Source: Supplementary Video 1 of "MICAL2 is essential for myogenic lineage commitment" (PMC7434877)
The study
The authors ask what MICAL2, an enzyme that oxidises actin and promotes filament disassembly, does as progenitor and stem cells differentiate towards skeletal, smooth and cardiac muscle, by lowering or raising its level.

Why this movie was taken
It was used to measure contraction rate in mouse embryonic stem cell line #5, which stably overexpresses Mical2 from a retroviral vector. Cells were grown as embryoid bodies (hanging drops, then suspension), plated on gelatin and filmed at day 11 of cardiac differentiation. Line #6 and a sham line carrying eGFP were filmed for comparison in other movies. The images appear to be plain transmitted light, with no fluorescent marker. The supplement says six independent beating clones were recorded for 60 s each; the first and last frames show different fields, so the file probably joins several recordings. No clock or scale bar is printed; frame interval and scale are not given. The black side bars and "clideo.com" mark come from video editing.

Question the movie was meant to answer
In each field, which areas move, if any, and how often and how regularly?

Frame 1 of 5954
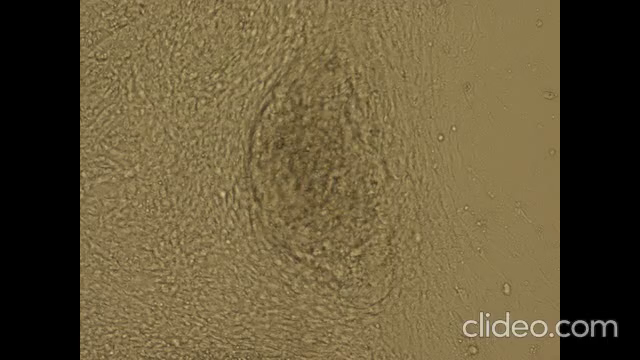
An embryoid body, plated on gelatin, has attached and spread: a thick oval mound of cells, dark because many layers scatter the transmitted light, sits within a dense outgrowth that thins towards a sparsely populated margin. Elongated cells run around the mound's flank, and a curved boundary sets off part of it, perhaps a fold or tissue interface; without a marker, cell types cannot be assigned. In other mouse embryoid body cultures, cardiomyocytes emerge as patches among mixed derivatives by about this stage. Pacemaker-like cells depolarise spontaneously, gap junctions pass the excitation on, and calcium entry and release drive actin-myosin sarcomeres, so a patch shortens together and pulls its passive neighbours along.

The experiment asks how such a culture behaves when Mical2 is stably overexpressed. MICAL2 oxidises actin and favours filament disassembly; elsewhere it has been linked to MRTF/SRF transcription, which supports muscle genes. Excess enzyme could therefore promote a contractile programme or disturb the filaments that contraction needs.

At this instant the tissue is cohesive and well spread, with no obvious widespread cell loss. The mound is a plausible contractile site, but a single frame cannot show whether it beats; that needs repeated, reversible displacement relative to the surrounding sheet.

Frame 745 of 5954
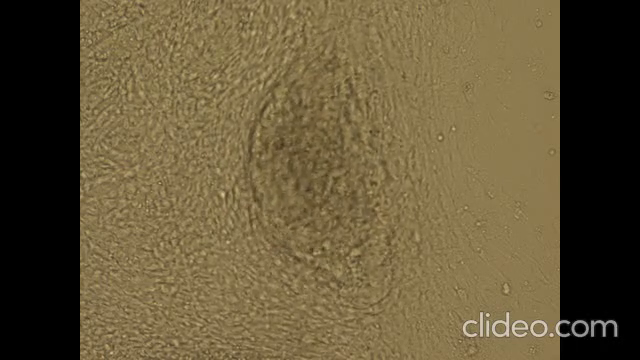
The embryoid body beats: its mound contracts as a unit at least eleven times in this interval and returns each time to the same resting shape. The cells stream towards a focus inside the mound and towards the flank opposite the curved boundary, and the patch loses roughly 12% of its area at full shortening, while the far sheet and the sparse marginal cells stay still. Seen about every 0.6 s (if each clone fills 60 s), a contracted mound is always followed by a relaxed or nearly relaxed one, so each twitch is brief. No strongly contracted view occurs across one stretch of roughly 11 s; this could be a pause, or beats falling between the views.

One coordinated movement across the mound suits electrically coupled cardiomyocytes sharing a calcium rise, with calcium removal, cross-bridge detachment and recoil of stretched neighbours restoring the shape. The cell type is inferred from movement, not a marker. The outgrowth keeps its attachment, without retraction, tearing or cell loss. Mical2 overexpression has therefore not abolished contraction here, but eleven beats is only a minimum and gives no rate.

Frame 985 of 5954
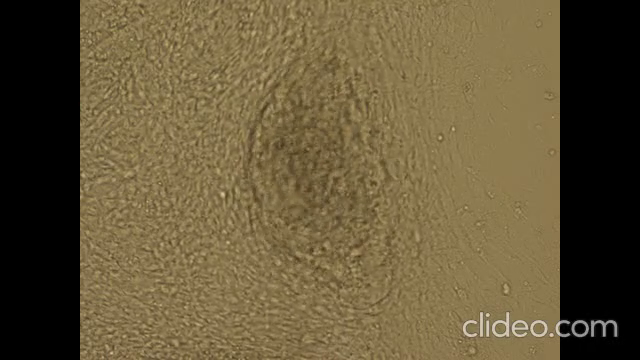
The mound goes on contracting, at least seven times in this interval, and more closely spaced contractions are caught near its end, about every 1.2-1.8 s at the estimated frame rate. Each time the core becomes darker and more compact, the curved boundary is drawn inward and cells at the lower end move towards the centre; between contractions the mound returns to its resting shape. The far sheet and marginal cells stay in place, which excludes a stage shift or refocusing. The extra darkness fits tissue that thickens as it shortens, putting more cells in the light path.

Upper and lower parts of the mound shorten together, as expected if gap junctions carry excitation across the patch quickly. The closer spacing could be a real quickening of the pacemaker, or only the views falling at a different phase of a steady faster beat. A true rate therefore stays open, and an effect of Mical2 on it needs the sham line.

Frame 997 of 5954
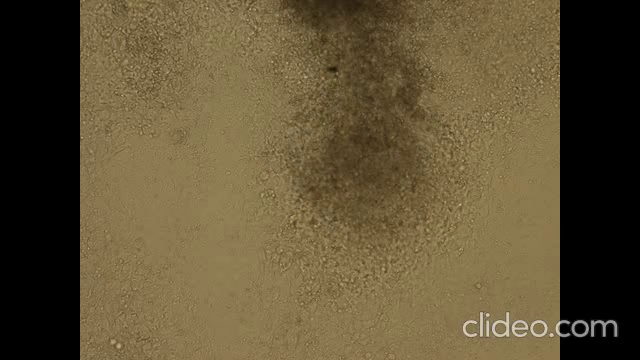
The movie has passed to a different culture, probably the second of the six clones, so the new shape is not a response of the first mound. That mound was still in its last two views. The switch comes about one-sixth of the way through; if each clone fills 60 s at normal speed, the file runs at roughly 16 frames per second.

This embryoid body has kept more of its tissue piled up: a dark, multilayered column runs into a still denser mass beyond the field, fringed by small, rounded-looking cells and then a thin, spread outgrowth. A looser cluster lies apart from it. Such variation between clones is common, since aggregate size and attachment affect spreading.

Cardiomyocytes could sit within the column or at its flank, but one view cannot show beating. In opaque tissue, contraction should show best as repeated tugging on the granular fringe. The first clone's beating says nothing yet about this one.

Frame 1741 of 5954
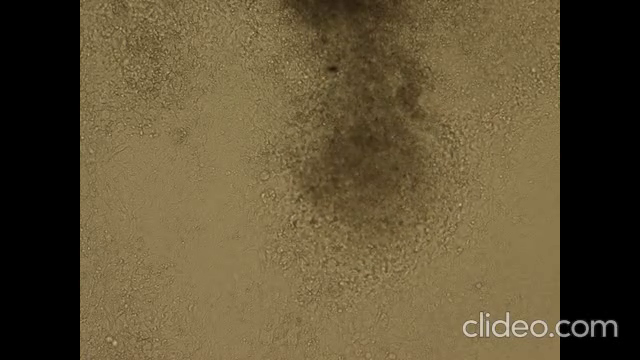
The second clone beats: the rounded end of its column contracts at least twelve times in this interval and relaxes fully between. Tissue from all round the end moves towards its middle. The column's neck is pulled down, the granular fringe is pulled in, and the notch beside the dark side lobe travels inward with them. The contracting area shrinks by roughly 9%, while the separate cluster and the distant sheet hold still, so the force is local.

A broad coupled group of cardiomyocytes inside the rounded end explains this better than a small group at one flank, because the notch, the lower end and the opposite side shorten in step. Settling of loose cells or slow non-muscle tension is ruled out as the cause by the repeated return. Contracted and relaxed views alternate for several views in a row, about 1.2 s from one contraction to the next, and then no strong contraction is seen for several seconds. This suggests a fairly steady beat sliding in and out of phase with the views, though pauses are possible.

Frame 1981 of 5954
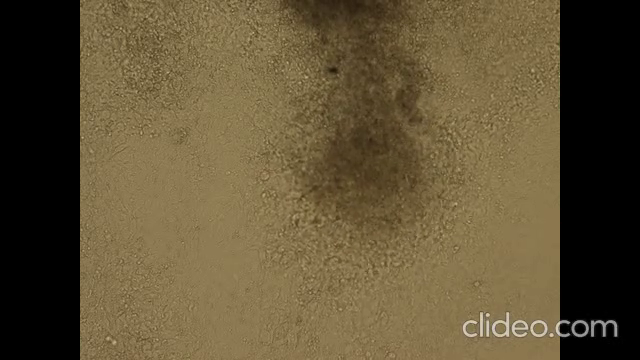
The second clone's rounded end keeps beating, with at least eight contractions in this interval, the last in its closing view. At each one the end narrows and darkens and its fringe is drawn inward; in the views between, it broadens to the resting shape, so this is repeated shortening and not a lasting compaction. From about midway contracted and relaxed views alternate steadily, roughly 1.2 s apart at the estimated frame rate. The distant sheet and marginal cells stay put.

This supports a coupled patch of cardiomyocytes filling the rounded end. Sustained non-muscle actomyosin tension or a focus change would not reverse so regularly. The resting outline is the same at the start and end of the recording, so the attached neighbours recoil completely and the tissue does not creep. The alternation shows regularity, but because a faster beat could look the same at this spacing of views, 1.2 s is only the simplest interval.

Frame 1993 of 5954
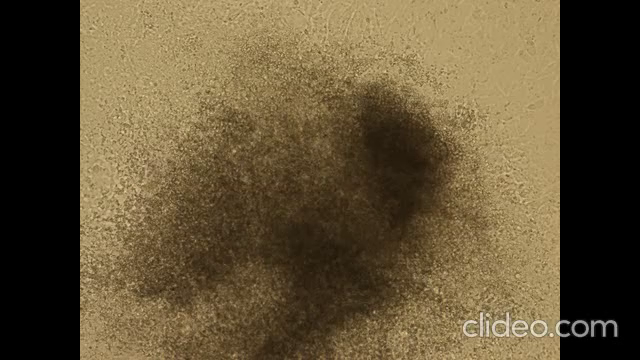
The movie has moved on to a third culture, so the abrupt change in shape is a cut and not a tissue response. It comes almost exactly one-third of the way through, as expected if six recordings of equal length were joined, which supports my earlier estimate of about 16 frames per second if each fills 60 s. The second clone's recording ended during one of its repeated contractions.

This embryoid body has spread into a broad, granular mound that keeps two especially thick regions: a compact oval lobe near one flank and a more irregular central mass, joined by thinner tissue. Elongated cells lie in the sparse outgrowth beyond. Either thick region could hold cardiomyocytes, but density alone does not identify them. If both do, the tissue between them matters: coupled cells there would let one pacemaker drive both together, whereas a non-conducting gap would allow separate rhythms. This view cannot yet show any beating.

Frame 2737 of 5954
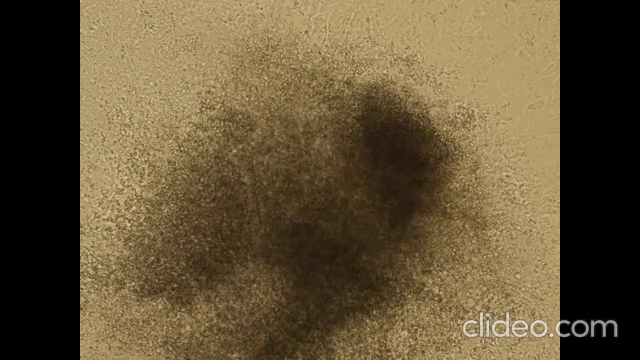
The third clone beats, with at least twelve contractions in this interval, and two zones on opposite sides of the mound shorten together. One is the granular upper flank, whose grains and adjoining outgrowth are pulled inward; the other lies beyond the lower end of the oval lobe, where the fringe is drawn back towards the mound. Each zone shrinks by roughly 6%, and both relax fully. Distant outgrowth stays still, so this is not drift or refocusing.

The dense lobe hardly moves and the central mass moves modestly, so the thickest tissue need not be where shortening is greatest, although opaque tissue may also hide it. The two zones rise and fall almost in step throughout, which suggests that one pacemaker drives both through conducting tissue between them, rather than two independent rhythms. Contractions are caught about every 1.2 s for several beats, then missed for several seconds, and then caught again. A fairly regular beat slightly out of step with the views would do this, but a true rate remains open.

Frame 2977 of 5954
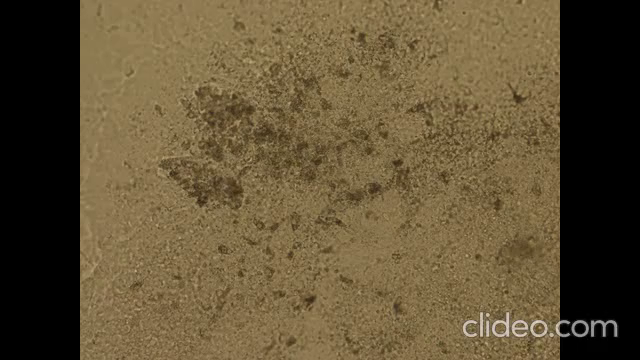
The movie has moved on to a fourth culture, almost exactly at the halfway point, so the thick mound has not dispersed. Before the cut the third clone contracted at least six more times. Its upper flank and the zone beyond the lobe still shortened almost together, again while the distant outgrowth stayed sharp and still. Full recovery between contractions confirms beating, and the shared timing keeps a common pacemaker the simplest explanation.

The new embryoid body has flattened into a thin, granular sheet with two ragged, clumped islands near one side and many small dark aggregates scattered over it. The aggregates may be multilayered cell groups, or rounded and dying cells resting on the sheet; without a marker I cannot tell. Cardiomyocytes in so thin a layer would shorten mainly sideways, so the aggregates could serve as natural markers of any pull. This single view cannot show beating.

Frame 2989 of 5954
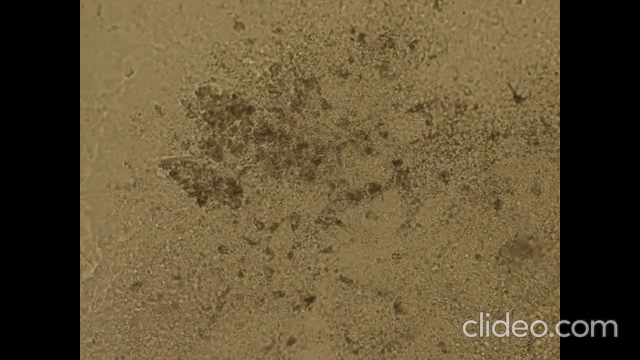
The fourth clone shows no detectable contraction across this short interval: both clumped islands keep their outlines and spacing, and the scattered aggregates around them stay in register. Slight softening of texture in the islands and sheet has no consistent direction, so I attribute it to compression and not to shortening.

If the estimate of about 16 frames per second is right, less than a second has passed. Mouse embryonic stem cell-derived cardiomyocytes in other cultures often beat about once or twice a second, but with pauses and much variation between clones. The patch could therefore be resting between beats, or a brief twitch could have fallen between the sampled moments. It could also be that this thin region holds few cardiomyocytes, or that firm attachment to the gelatin keeps their shortening too small to see. Beating remains open for this clone.

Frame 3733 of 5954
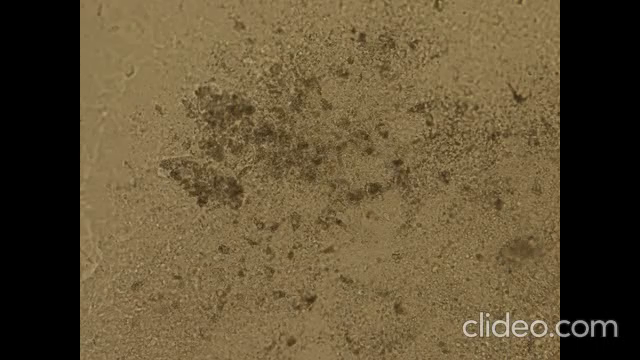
The fourth clone beats clearly, with at least fifteen contractions in this interval, and the muscle-like movement lies in the thin sheet, not in the clumped islands. Around the upper end of the chain of dark clumps, sheet and aggregates slide towards the larger island; on the far side of the smaller island, the sheet gathers towards two further patches. These areas shrink by roughly 7-8% and then recover. The islands themselves move much less, and distant aggregates almost not at all.

Cardiomyocytes spread through the sheet would shorten sideways like this, carrying attached aggregates with them and being restored by stretched neighbours. The patches beat at the same times, but in partly contracted views one is often further along than the other. That fits excitation or relaxation passing between coupled patches with a short delay; direction cannot be told. Successive contractions are often 1.8 s apart at the estimated frame rate, or a multiple of it, which suggests a regular rhythm, although extra beats could fall between the views. Beating this vigorous shows that a thin, anchored sheet of the overexpressing line still generates useful force.

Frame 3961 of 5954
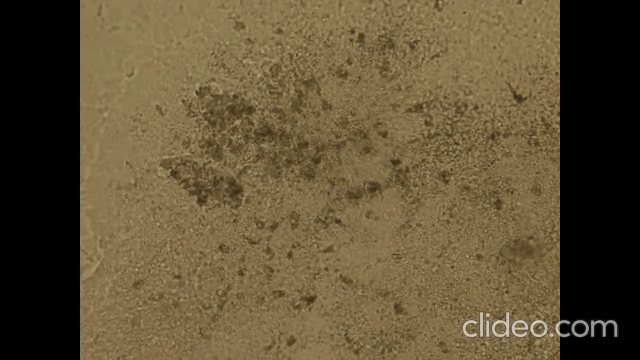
The fourth clone keeps beating in its thin sheet, now caught at strikingly even spacing: eight contractions, one about every 1.8 s at the estimated frame rate. Each time the upper end of the chain of clumps and the sheet around it are drawn towards the larger island, the patches on the far side of the smaller island gather too, and everything returns to its resting place. The islands move little and the distant tissue holds still, so the stage did not move.

Even spacing points to a steady pacemaker driving the whole sheet, though a faster steady rhythm would look the same if intervening beats fell between the views. In some views the sheet beside the chain is clearly contracted while the other patches are only partly so, which suggests a short conduction delay across the tissue. The dense islands are probably passive loads carried by the sheet. Full recovery after each beat implies intact relaxation as well as shortening.

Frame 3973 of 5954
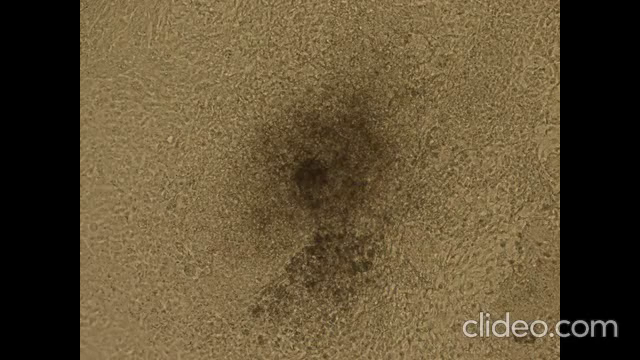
The movie has cut to a fifth culture, almost exactly two-thirds of the way through as six equal recordings predict, so the fourth clone's tissue has not gathered into this new mound. The fourth clone was still beating evenly when its recording ended.

The new embryoid body sits in a continuous cell sheet that fills the field. Its centre remains multilayered, with a small, dense, rounded core in a broad, diffuse mound that grades into the sheet. Beside it lies a coarser, granular wedge with one sharp, straight edge, perhaps a fold or a boundary between tissues; the clumped cells there could be living or dying.

Cardiomyocytes could lie in the core, the mound or the neighbouring sheet. Because the mound merges smoothly with its surroundings, a contraction would probably spread strain widely, and the wedge's edge should reveal any pull best. Too little of this clone has been seen to judge whether it beats.

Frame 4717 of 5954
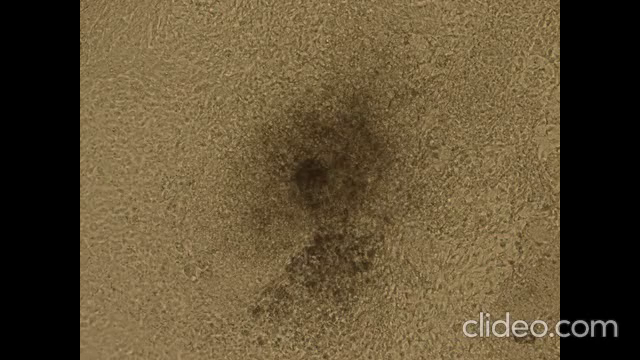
The fifth clone beats, weakly but across a wide area. Contraction is caught in at least eight separate episodes in this interval, each followed by a return to rest. Tissue at the mound's flank, near the tip of the wedge, is drawn in most strongly, and the wedge's straight edge moves with it, as I expected of a good strain marker; the rounded core moves least. The contracting area shrinks by only about 5%, and the far sheet stays still.

Cardiomyocytes therefore probably lie in the diffuse mound and the sheet joining it to the wedge, not only in the dense core. A continuous, anchored sheet is a large passive load, which could keep shortening small even with normal calcium release, although fewer muscle cells would do the same. In partly contracted views the mound's core and upper part often differ from the flank near the wedge, so activation or relaxation probably crosses the tissue with a delay. Several episodes span successive views about 0.6 s apart. That could mean slow contractions, but more likely a beat close to the spacing of the views, which would make eight a clear underestimate.

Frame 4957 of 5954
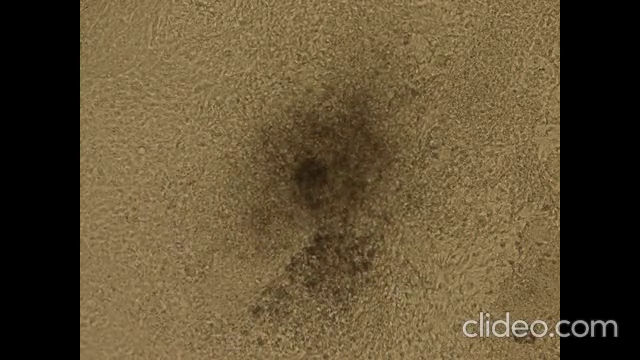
The fifth clone keeps beating in this interval, with at least two clear episodes of contraction in the mound and a weaker movement near the end. The flank near the wedge's tip and the wedge's straight edge are drawn towards the mound together and then released, while the core shifts only slightly and the far sheet holds still. This is the tug on attached neighbours expected of a contraction, so it is not image flicker.

In one episode the movement grows over three successive views and is then gone at the next. Real heart-cell twitches usually shorten faster than they relax, so this slow build-up and sudden loss is probably a strobe effect: a beat nearly as fast as the views would be seen a little earlier in its cycle each time. If so, the true beat is faster than one per episode. While it builds, the core and upper mound are further contracted than the flank, again suggesting a delay across the tissue. Resting shape is unchanged throughout, so the tissue stays well attached and relaxes completely.

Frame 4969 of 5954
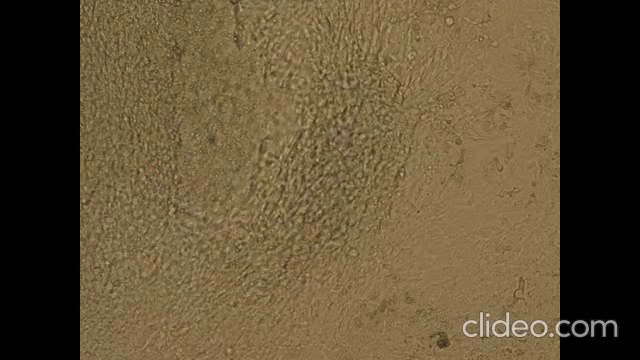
The movie has cut to the sixth and probably last culture, almost exactly five-sixths of the way through, so the fifth clone's mound and core have not dispersed. That clone was still making small, reversible contractions late in its recording.

This field shows no opaque mound. The tissue is a spread outgrowth, in which a crowded ridge of small, elongated cells borders a smoother, finer-textured area and thins on its other side into nearly bare substrate with scattered single cells. Many ridge cells lie roughly parallel, and spindle-shaped cells fan out from its upper end. Such alignment usually arises as crowded cells migrate and pull on one another, and fibroblast-like or smooth muscle cells can do this as well as cardiomyocytes, so it does not identify muscle.

If coupled cardiomyocytes lie in the ridge, they would probably shorten mainly along its length, and the thin tissue should hide less of that motion than the earlier mounds did. This first view cannot show whether they beat.

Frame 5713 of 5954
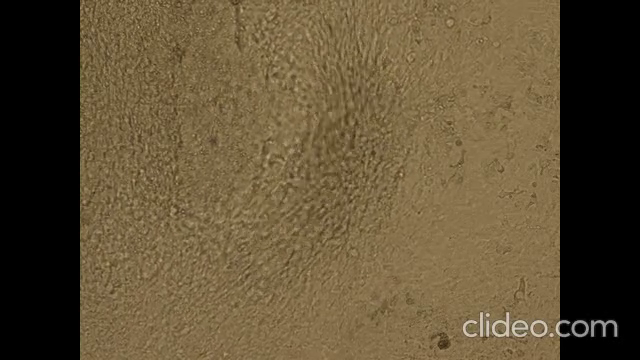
The sixth clone beats strongly: its crowded ridge contracts at least fifteen times in this interval, relaxing between. Cells fanning from the upper end and cells of the long lower tail both stream towards the ridge's middle, which darkens and loses roughly 11% of its area. The single cells on the bare substrate barely move, so the force is local. Most of the pull runs along the ridge, as I expected of aligned cells in thin tissue.

Contractions are caught at nearly even spacing, about 2.5-3 s apart at the estimated frame rate. A steady pacemaker would produce this, although a faster steady beat could give the same pattern. The current view is a partial phase and not the peak: the upper end is still well contracted and drawn into streaks, probably smeared by fast motion, while the lower part is less so. In other partial views the lower part is ahead. The two ends are therefore slightly out of step, as if excitation or relaxation travels along the coupled ridge. Clearly, Mical2-overexpressing cells can still generate substantial force.

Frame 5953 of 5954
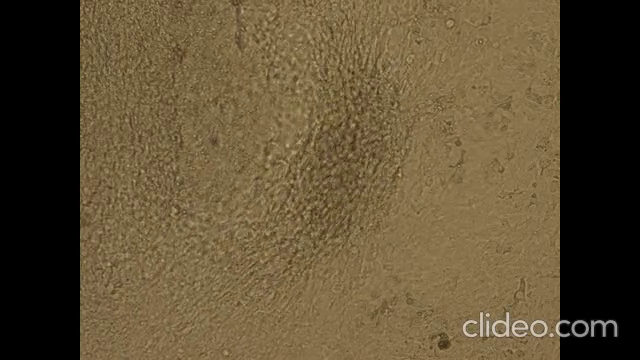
The sixth clone's ridge relaxes from the streaked phase and then beats at least six more times, with the last contraction in progress as the recording ends. Each time the middle of the ridge darkens and compacts while cells from both ends are pulled in, then the cells separate again. The single cells on the bare substrate barely move. Spacing stays nearly even, about 2.5 s between caught contractions at the estimated frame rate, so the rhythm looks regular. The movement often builds over two views and is gone by the next; because muscle usually shortens faster than it relaxes, the true beat may be faster and only strobed by the views.

Calcium removal and cross-bridge detachment, with recoil of attached neighbours, would probably restore the ridge each time.

All six clones beat. Shortening is largest in the first mound and this ridge, intermediate in the second clone's rounded end, smaller in the third clone's two zones and the fourth clone's sheet, and smallest in the fifth clone's merging mound. High Mical2 is therefore compatible with regular, forceful contraction, but the counts are minimum values and give no comparison with sham cells.

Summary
Six embryoid bodies from the Mical2-overexpressing line appear in turn, with cuts near frames 993, 1985, 2977, 3969 and 4961 (about 60 s each, if played at roughly 16 frames per second). All six beat. In such cultures, coupled cardiomyocytes depolarise spontaneously, calcium engages their sarcomeres, and the shortening patch tugs on attached neighbours that help restore its shape. No marker identifies the muscle here.

The first mound compacts by about 12% of its area at each beat, the second clone's rounded end by 9%, two zones flanking the third clone's mound by 6%, patches of the fourth clone's thin sheet by 7-8%, the fifth clone's mound and adjoining sheet by 5%, and the sixth clone's ridge by 11%. Every patch returns to the same resting shape. Outgrowths stay attached throughout, without visible tearing or widespread cell loss.

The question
Where: the first clone's whole mound (frames 1-985), the second's rounded end (997-1981), the third's upper flank and the zone beyond its lobe together (1993-2971), the fourth's sheet beside the chain of clumps and beyond the smaller island (2989-3961), the fifth's mound flank with the wedge edge (3973-4957), and the sixth's ridge (4969-5953). How often: viewed every 10 frames (about 0.6 s), at least 18, 19, 18, 23, 10 and 22 contractions are caught in the six clones. These are minimum values; a beat near the spacing of the views is strobed, most likely in the fifth and sixth, so true rates need every frame. For scale, mouse iPS cell-derived cardiomyocytes in one other study averaged about 29-78 beats per minute before drug (PMC7169008). How regularly: contractions recur evenly in the late fourth clone (every 30 frames, about 1.8 s) and in the sixth (about 44 frames, 2.7 s), which fits a steady rhythm, even if a faster one. The first to third show runs of contractions and gaps of several seconds that could be pauses or strobing. The sham and line #6 movies also show repeated contraction, but this sampling cannot compare rates, so no effect of Mical2 on rate is shown.

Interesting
First, visible shortening depends on tissue form: largest in a discrete mound and an aligned ridge, smallest in the mound merging with a continuous sheet. Passive load and anchorage may limit shortening, or muscle content may differ. My confidence is moderate for the difference, low for the cause, with six clones. Calcium imaging with traction-force measurement, then cardiac troponin staining, would separate these.

Second, parts of one patch are slightly out of step in the fourth, fifth and sixth clones: in partial phases the two ends of the ridge, or separate patches of sheet, differ, whereas the first three move almost as one. Slow conduction along thin or mixed tissue could cause this. I am moderately confident of the delay, but not of its direction. Optical mapping of voltage or calcium would show where each beat starts.

Third, dense tissue is often not the moving tissue: the third clone's lobe, the fourth's islands and the fifth's core move least. I am confident of this for the islands, less for opaque tissue that may hide shortening. Filming, then staining the same field for sarcomeric actinin and a cell-death marker, would test it.

